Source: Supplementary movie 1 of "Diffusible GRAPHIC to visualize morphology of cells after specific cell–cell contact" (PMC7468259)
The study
The authors modify GRAPHIC, a pair of non-fluorescent split-GFP fragments displayed on the outer cell surface by GPI anchors. One cell population carries the NT fragment and another the CT fragment; a fluorescent GFP can form when the two fragments meet. In the version used here (dGRAPHIC), the leucine zipper domains have been removed from both probes. They test it in cultured cells, Xenopus embryos and neurons.

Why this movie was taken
It is part of the basic description of the probe over time. Two populations of living LLCPK1 epithelial cells are co-cultured on a glass-bottomed dish: NT-probe cells have red nuclei (H2B-mCherry) and CT-probe cells have blue nuclei (H2B-Azurite). Green is reconstituted GFP. Fluorescence is overlaid on a grey differential interference contrast image. It is a single panel, opening with a title card. The movie covers 35 h; the frame interval and scale are not stated.

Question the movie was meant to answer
As the two populations establish contact, does green signal appear, and if so when, where and on which cells, and does its distribution or intensity change over time?

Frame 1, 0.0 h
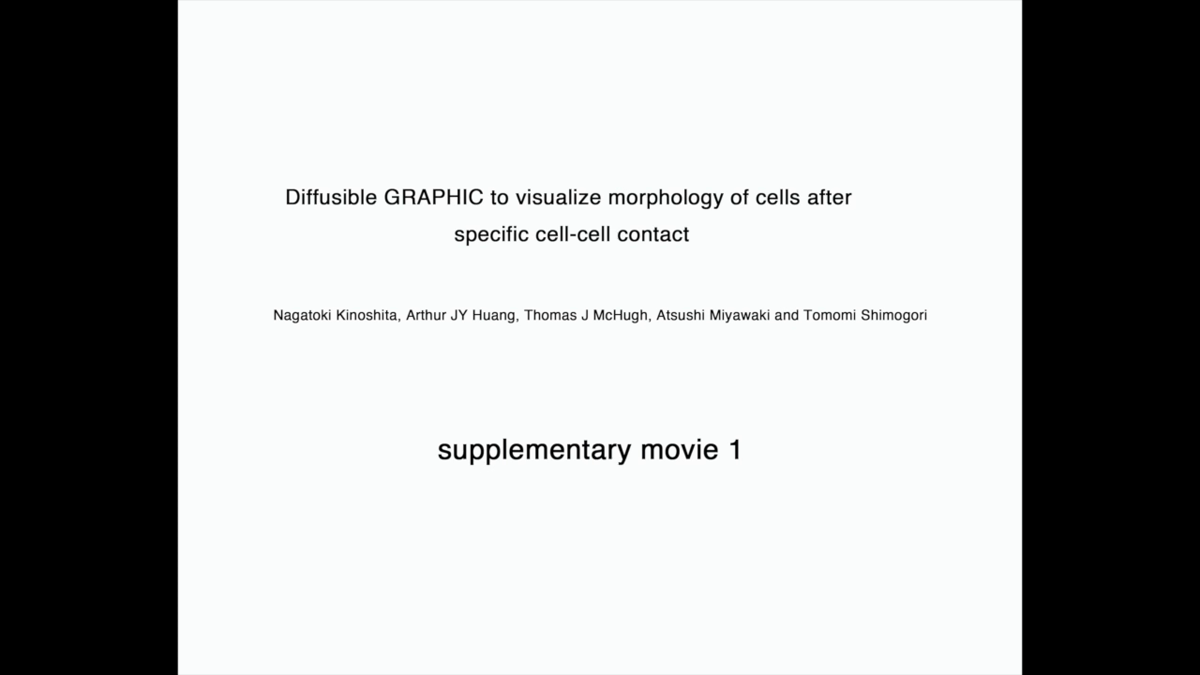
The system is a co-culture of two LLCPK1 populations, an epithelial line from pig kidney whose cells spread, crawl into one another and join by cadherin-based junctions into a sheet. Each population displays half of a split GFP on its outer surface, held only by a GPI lipid anchor: cells marked by H2B-mCherry carry the NT fragment, those marked by H2B-Azurite the CT fragment. Neither half fluoresces alone, so GFP should form only where unlike cells bring their membranes close enough for the halves to bind; contacts between like cells should stay dark. The chromophore must then mature, so signal should lag behind touch, and split-GFP assembly is generally close to irreversible.

The open question is where the GFP goes. GPI-anchored proteins usually diffuse freely within the outer leaflet, but a complex anchored in two membranes would be trapped at the interface. Without leucine zippers to reinforce that bridge, one anchor might be pulled free, letting GFP spread over one or both cells; endocytosis could also carry it inside.

This frame is only the title card, so it shows no cells and the starting state of contact is unknown. Its word "diffusible" states the authors' interpretation, which the coming frames must test.

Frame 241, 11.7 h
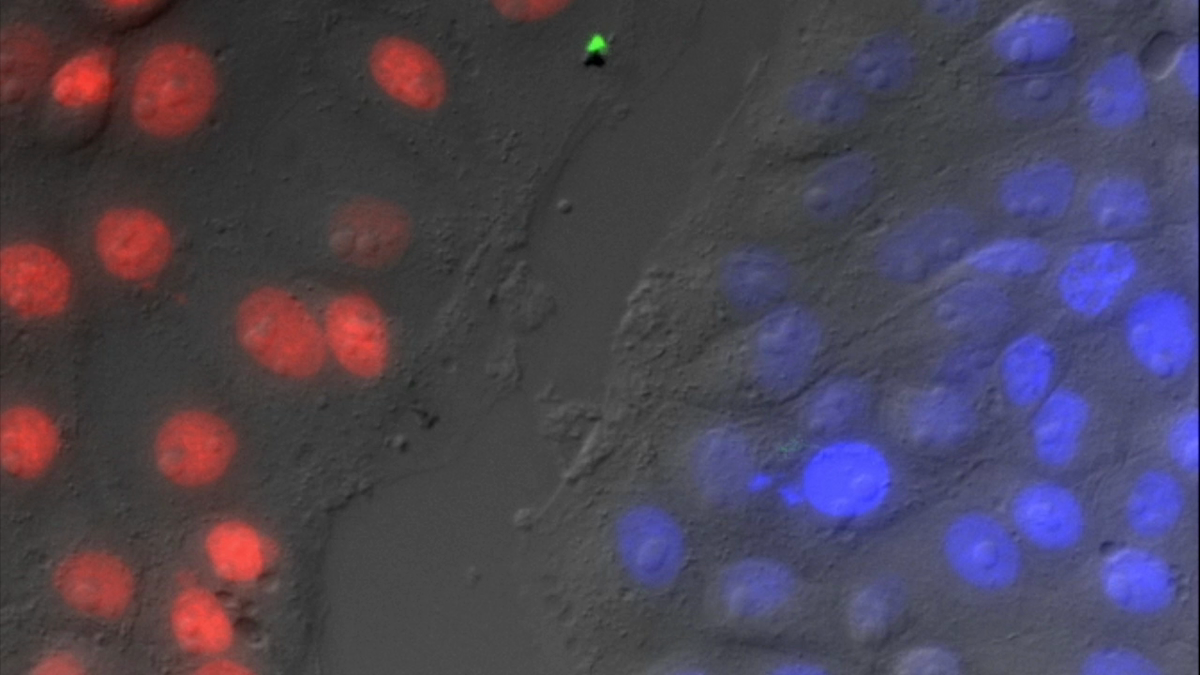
The two populations face each other as separate epithelial sheets, NT cells on one side and CT cells on the other, with a strip of mostly bare glass between them. Both margins carry broad, thin lamellae, and the CT edge is roughened by what look like ruffles. This is typical of epithelial cells with a free edge, where actin assembly pushes the membrane forward and the followers stay joined behind. The sheets are probably closing the gap, though this first view of cells cannot show movement. The edges come close midway along the gap, but a lasting contact is not clear. The label clock has so far counted only the title card, so 11.7 h is really the start of imaging; if the stated 35 h belong to the imaging alone, intervals on this clock are about one and a half times longer in reality.

Neither sheet shows GFP on its membranes, although like cells adjoin one another throughout. One probe alone therefore gives no visible signal, and sharing medium across the gap is not enough, which argues against released probe as a major source. The single bright speck sits on a compact particle rather than outlining a cell, so it is probably autofluorescent debris.

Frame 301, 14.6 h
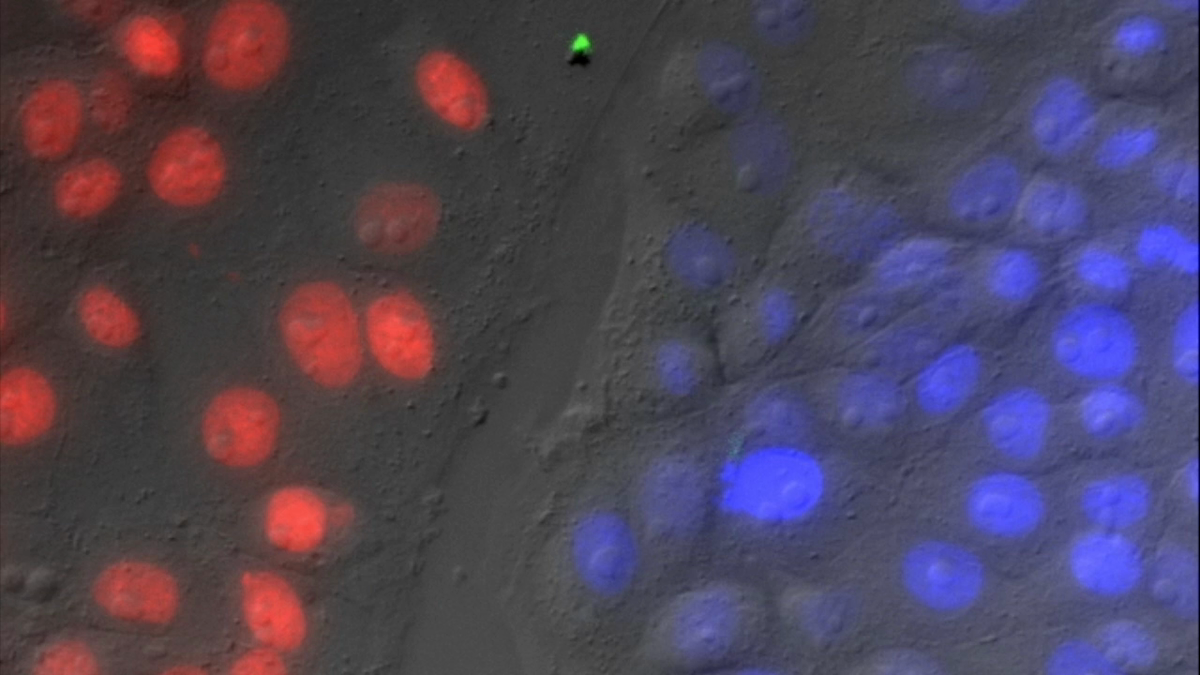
Both sheets are advancing to close the gap, so the movement suggested earlier is now visible. The bare strip has shrunk to well under half its width over much of its length, and the margins nearly touch at one end. Nuclei behind the edges shift forward too, NT and CT populations toward each other, so whole cells migrate rather than just lamellae stretching. Actin-driven protrusion at the margin, with junctions pulling followers along, probably drives this.

Cells also divide during closure: one NT cell and a CT cell deep in its sheet each pass from a condensed chromosome plate to two nuclei between one image and the next, probably about 50 min. A CT cell just behind the margin does the same near the end, showing that the probe-bearing cells are healthy and proliferating.

No membrane GFP has appeared, as expected without established contact. The bright speck stays put relative to the glass while NT cells move past it, supporting debris. A faint glimmer beside the brightest CT nucleus predates contact, so it is probably autofluorescence.

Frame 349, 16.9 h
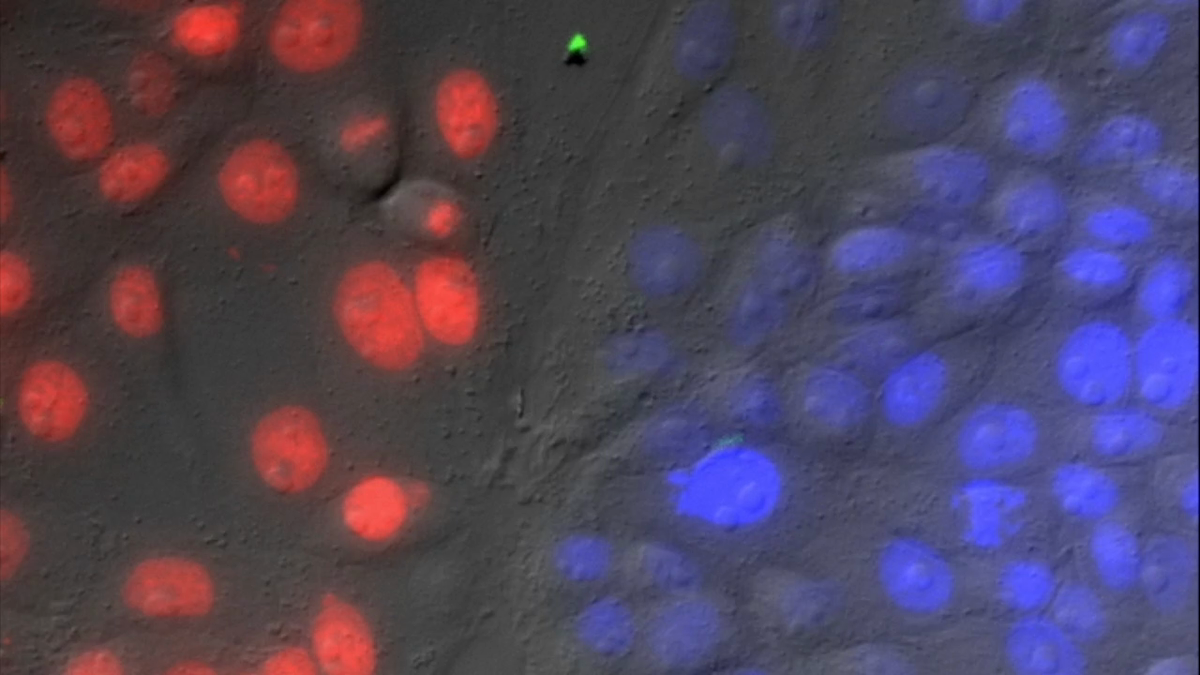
The two sheets are now meeting: NT and CT lamellae abut, and perhaps overlap, along much of the former gap. Smooth bare glass seems to remain only toward one end. NT nuclei kept advancing and the CT margin pushed forward with ridged, folded membrane in the middle, suggesting protrusions colliding with the opposing edge, although DIC cannot show whether junctions have formed.

No GFP outlines this new boundary. That fits contact only just made: the halves must still find each other, bind and mature a chromophore, which for split GFPs typically takes tens of minutes or more. Dark contact this early therefore does not mean the probes fail. The faint glimmer travels with its CT cell, behind the front, which still favours a signal unrelated to contact.

Division continues during closure. A CT cell at the margin separates its chromosomes and gives two daughters, while an NT cell near the front rounds up and splits its chromatin into two compact masses with a cleft between the daughters.

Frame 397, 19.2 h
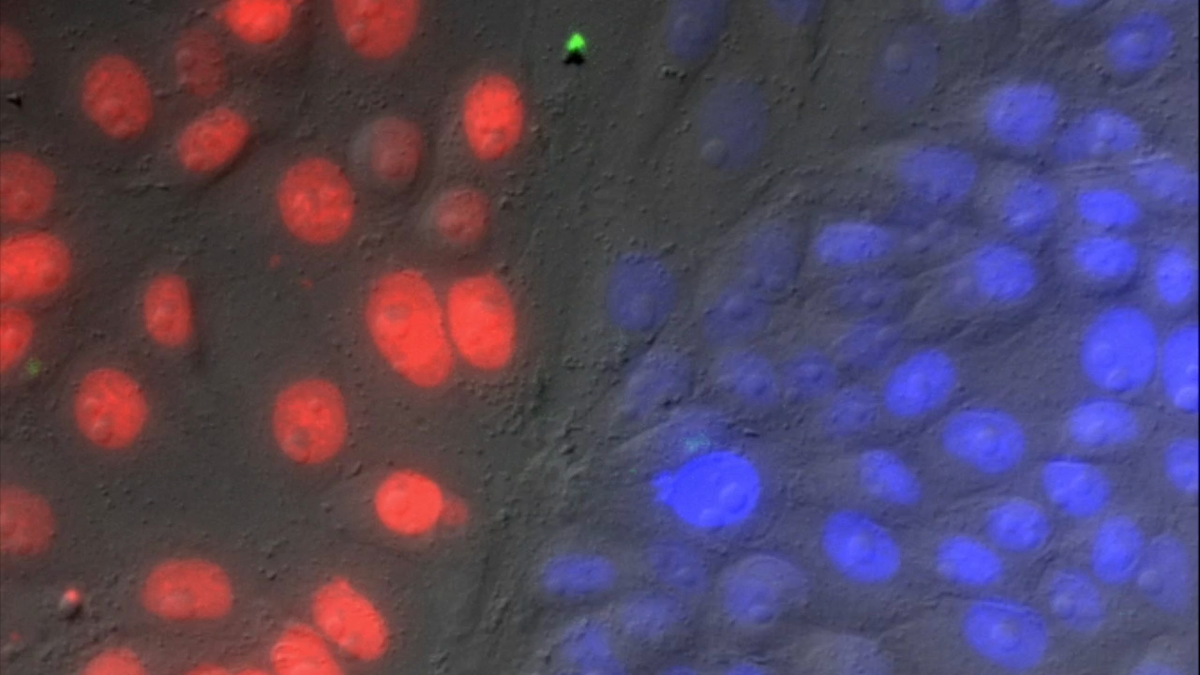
The two sheets are now settling against each other. NT nuclei keep advancing, several in the rear moving farther than those at the front, so cells probably crowd up behind the stalled margin. The CT front moves less uniformly, and the folded membrane in the middle has smoothed, as expected when colliding lamellae stop ruffling.

The boundary still carries no clear GFP after what is probably three to four hours of apparent apposition. Maturation may still be limiting, although a half-time of roughly 40 min for a typical split GFP (PMC5871787) suggests that other steps count too: too few halves may have paired to detect. Lamellae may also merely overlap without close membrane contact, which DIC cannot exclude. A faint granular patch enters view beside an NT nucleus far behind the front and travels with its cell. It resembles the CT glimmer, so autofluorescent vesicles are likely, although contact outside the field cannot be ruled out.

The two NT daughters exit mitosis: their chromatin decondenses by 17.7 h and they then flatten gradually. Deep in the CT sheet, a cell with condensed chromosomes also appears to complete division.

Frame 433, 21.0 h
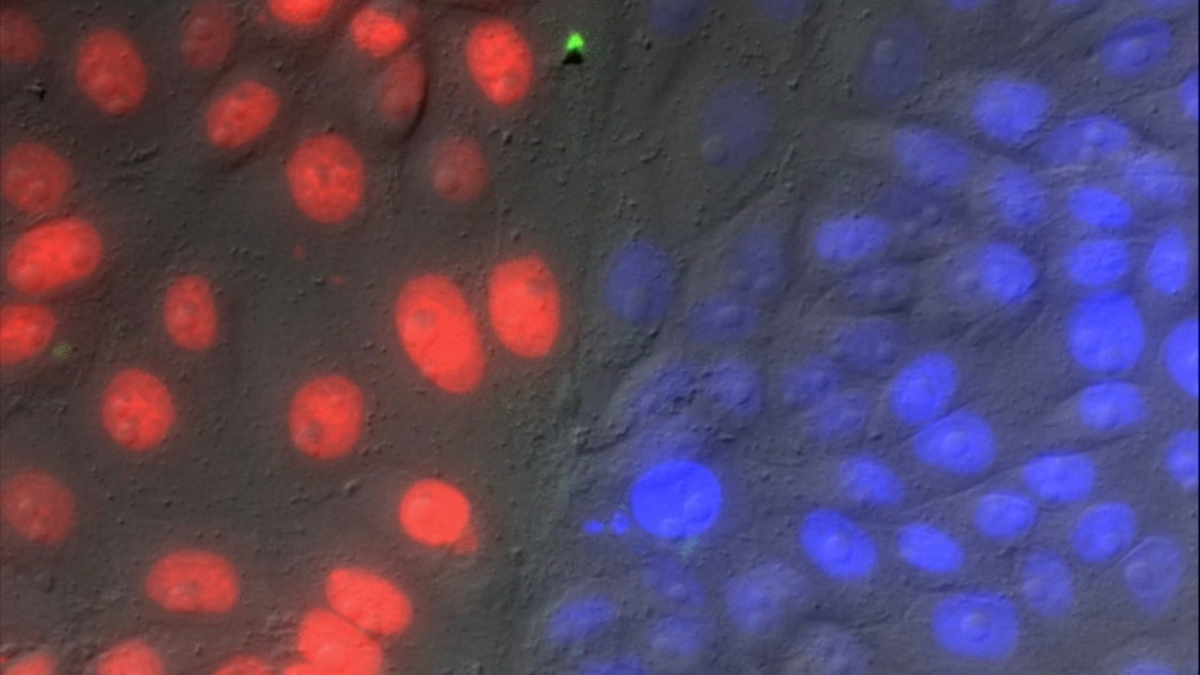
Reconstituted GFP probably begins to appear here, as a very weak trace along the NT-CT boundary. It first rises above background at about 20 h, shows a small brighter spot midway at about 20.4 h, and has not clearly strengthened by 21.0 h. A faint haze covers the NT-side lamella nearby, but it is too close to background to show spread across a cell. Because like-cell contacts stay dark and the signal emerges at the front, unlike-cell contact is its likely source. Counting only imaging time, roughly four to five hours separate apparent apposition from this first trace. That is longer than chromophore maturation alone usually takes, so membranes coming close and halves pairing probably add to the delay; a secreted relative of this probe needed about 3 h of co-culture (PMC10697979). Overlapping lamellae could also concentrate background.

NT nuclei keep pressing toward the boundary. The brightest CT cell moves toward it too, and its nuclear protrusion separates into small chromatin bodies resembling micronuclei, probably reflecting abnormal nuclear structure. Its glimmer shifts around the nucleus, as perinuclear vesicles could, which still argues against surface GFP.

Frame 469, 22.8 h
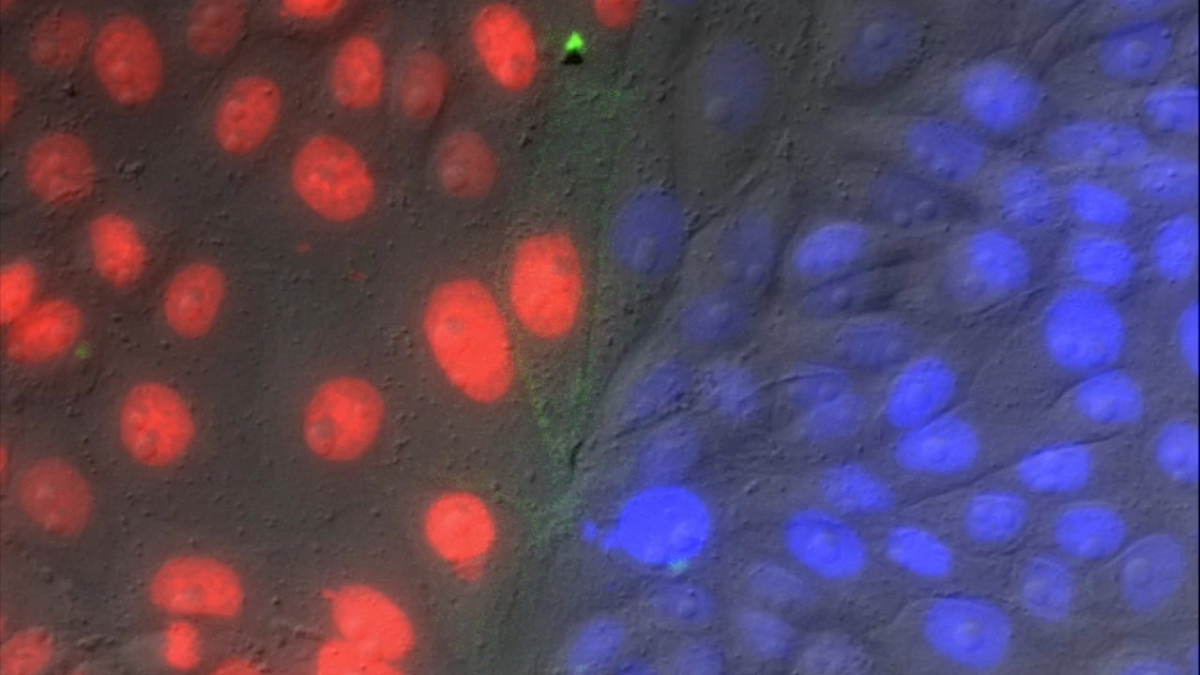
Reconstituted GFP is now convincingly present, and it no longer looks confined to the line of contact. From about 21.6 h it strengthens as a granular patch at the junction. By 22.8 h it speckles the surface of a front NT cell and traces that cell's tapering outline, including its border with the NT neighbour behind. That border joins like cells, which cannot make GFP by themselves, so complexes formed at the NT-CT interface have probably spread laterally on the NT membrane. This would fit a CT anchor pulled from its own membrane, though a thin CT lamella lying over or under the NT cell could give a similar pattern. CT cells show no comparable outline; the perinuclear glimmer is unchanged.

The front NT nucleus keeps shifting toward the boundary, while farther back an NT cell condenses its chromatin and divides into two daughters. The CT chromatin bodies rejoin the nuclear protrusion, so calling them separate micronuclei was premature.

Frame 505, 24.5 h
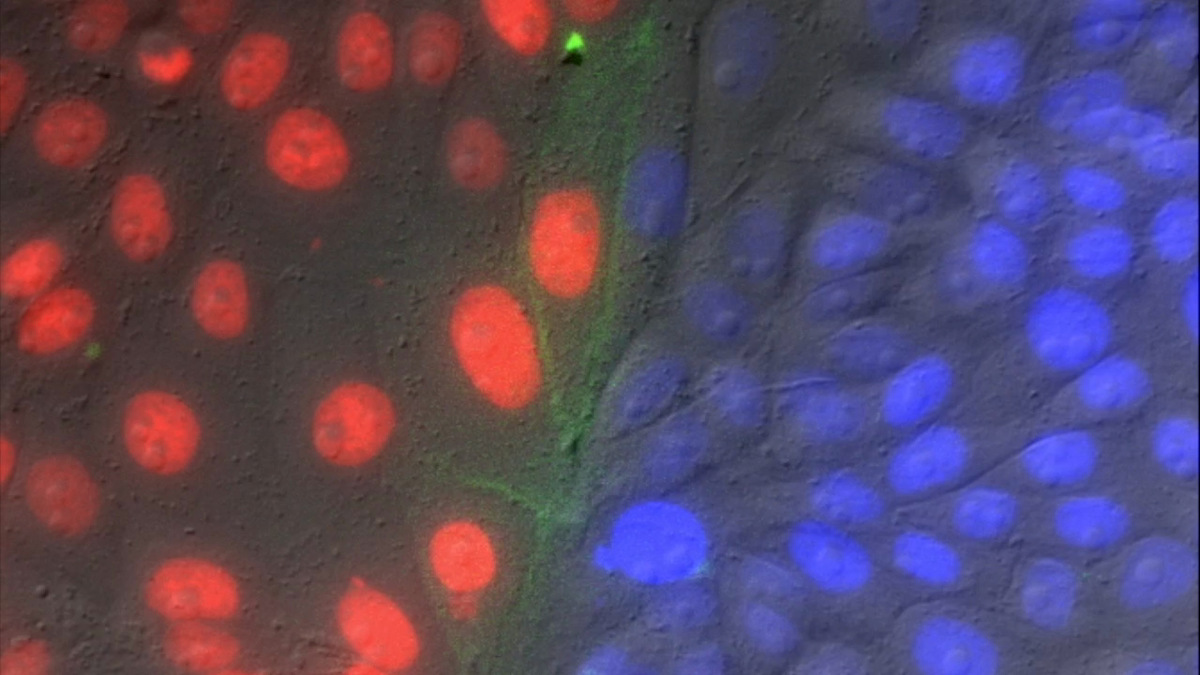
NT cells are accumulating reconstituted GFP, and it is now spreading over more than one of them. The front NT cell brightens across its surface and along both sides, while a second border, running from the NT-CT junction back between other NT cells, is only hinted at first, becomes clear by 23.3 h and then persists. Haze also covers neighbouring front NT cells. Like cells cannot make GFP alone, so a second lit NT-NT border strengthens the case for complexes diffusing through the NT membrane, probably after the CT anchor pulls free. A hidden CT lamella would have to follow both borders. These borders may stand out partly because side membranes are seen edge-on.

CT cells still lack comparable outlines, so the spread looks one-sided, for reasons not shown here. Rising signal suggests that pairing and maturation continue.

Farther back, an NT cell condenses its chromatin by 23.9 h; it remains compact at 24.5 h, without visible separation. The CT nuclear protrusion shortens into a blunt bump.

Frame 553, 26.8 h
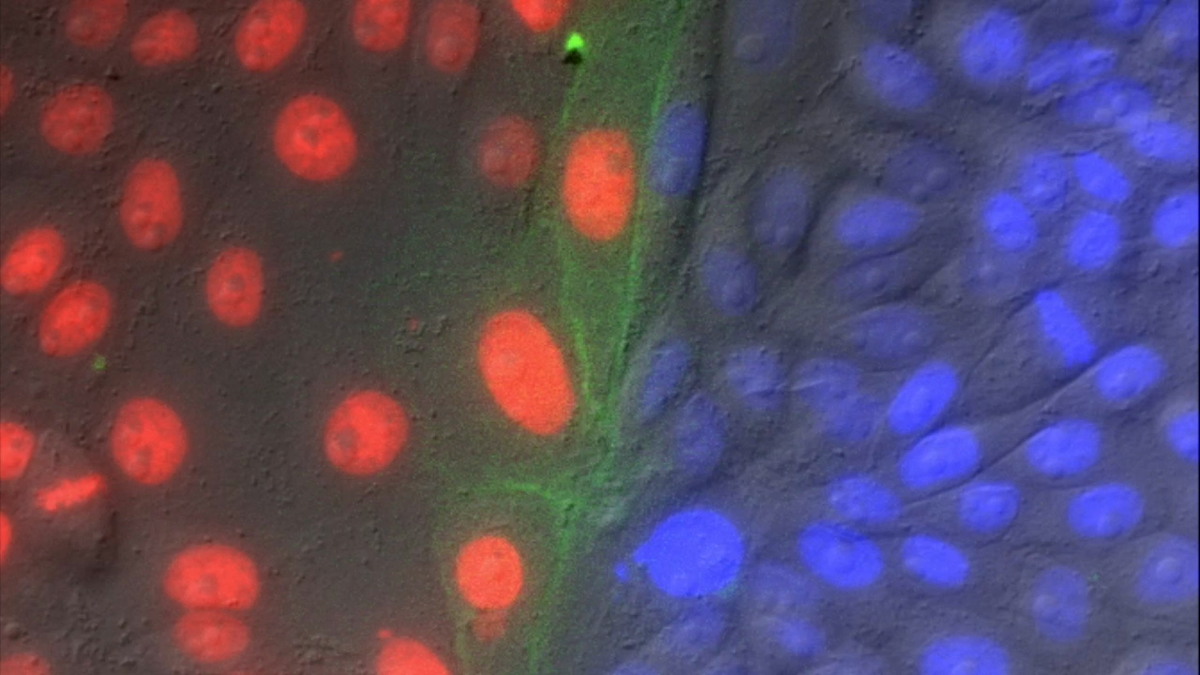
The front NT cells keep accumulating reconstituted GFP, which outlines whole cells more fully. The foremost NT cell now carries continuous lines along both its CT-facing side and its NT neighbour, with haze across its surface between them. The neighbour's border toward the cell below strengthens too, and that lower cell's far side becomes traceable. Haze fades toward rear NT cells. This fits membrane diffusion from an interface that still produces complexes, although overlying CT membrane is not excluded. Adjacent CT cells show no outline, but a paler signal now lies just past the NT-CT junction, along a fold near the edge of a CT cell; it could be GFP on CT membrane or NT membrane lying beneath.

The contact line itself moves toward the CT side: front NT nuclei advance more than rear ones, and neighbouring CT nuclei yield, while the debris stays fixed. The NT sheet is probably pushing or outspreading the CT sheet, so contact does not halt migration here.

One NT and one CT cell each form a metaphase-like plate by 26.8 h. The CT nuclear protrusion separates again into small chromatin bodies, reviving the micronucleus possibility.

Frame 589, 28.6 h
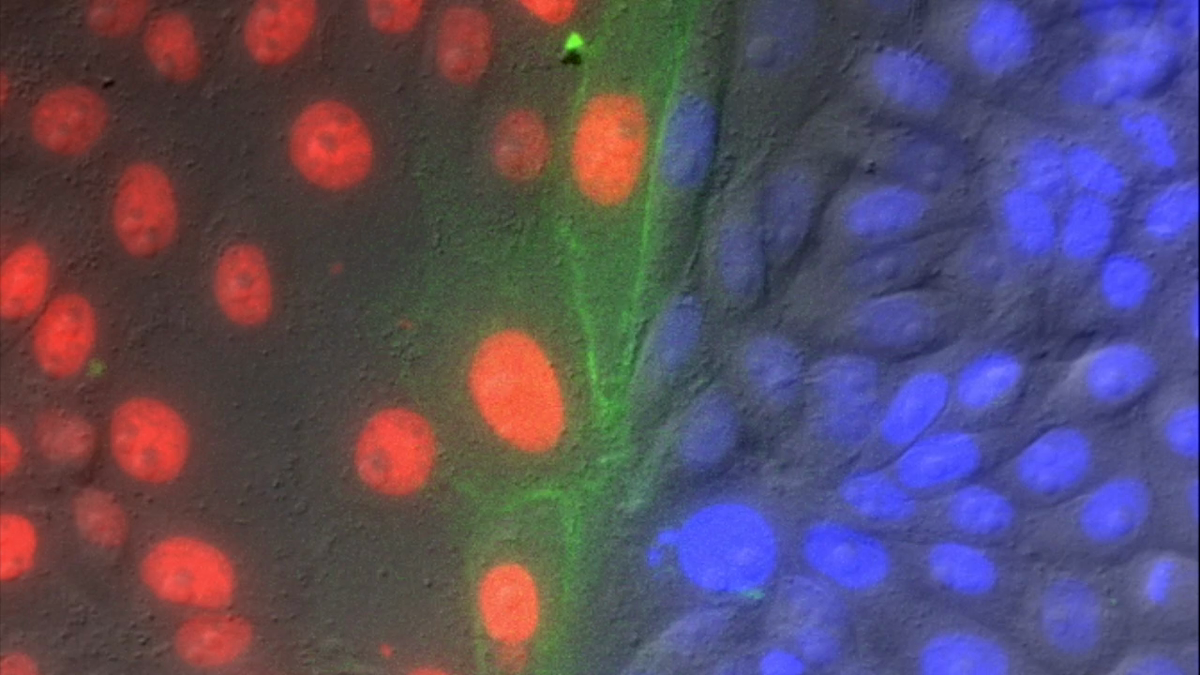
Reconstituted GFP continues to build up on the front NT cells, increasingly as a sheet of signal rather than only lines. The foremost NT cell brightens between its two outlined sides, and haze strengthens over the large NT neighbour, grading off toward rear cells. Continued supply from the interface and lateral diffusion in the NT membrane would explain this, with edge-on side membranes still giving the brightest lines. The adjoining CT cells remain unoutlined, so the asymmetry persists despite hours of contact. It is not absolute: the pale signal past the junction is now a distinct, tapered strip beside a CT nucleus. Because it appeared only as NT cells lit up, GFP on CT membrane or an underlying NT lamella explains it better than autofluorescence. The CT perinuclear glimmer stays compact beside its nucleus.

Forward movement is now uneven: the lower front NT nucleus and the brightest CT nucleus shift toward the CT side, while the foremost NT nucleus slides along the boundary and the large NT nucleus retreats slightly.

Both metaphase cells, one NT and one CT, have separated their chromosomes by 27.4 h, and their daughter nuclei decondense by 28.6 h. Neither mitosis touches the interface, and neither daughter pair gains visible GFP.

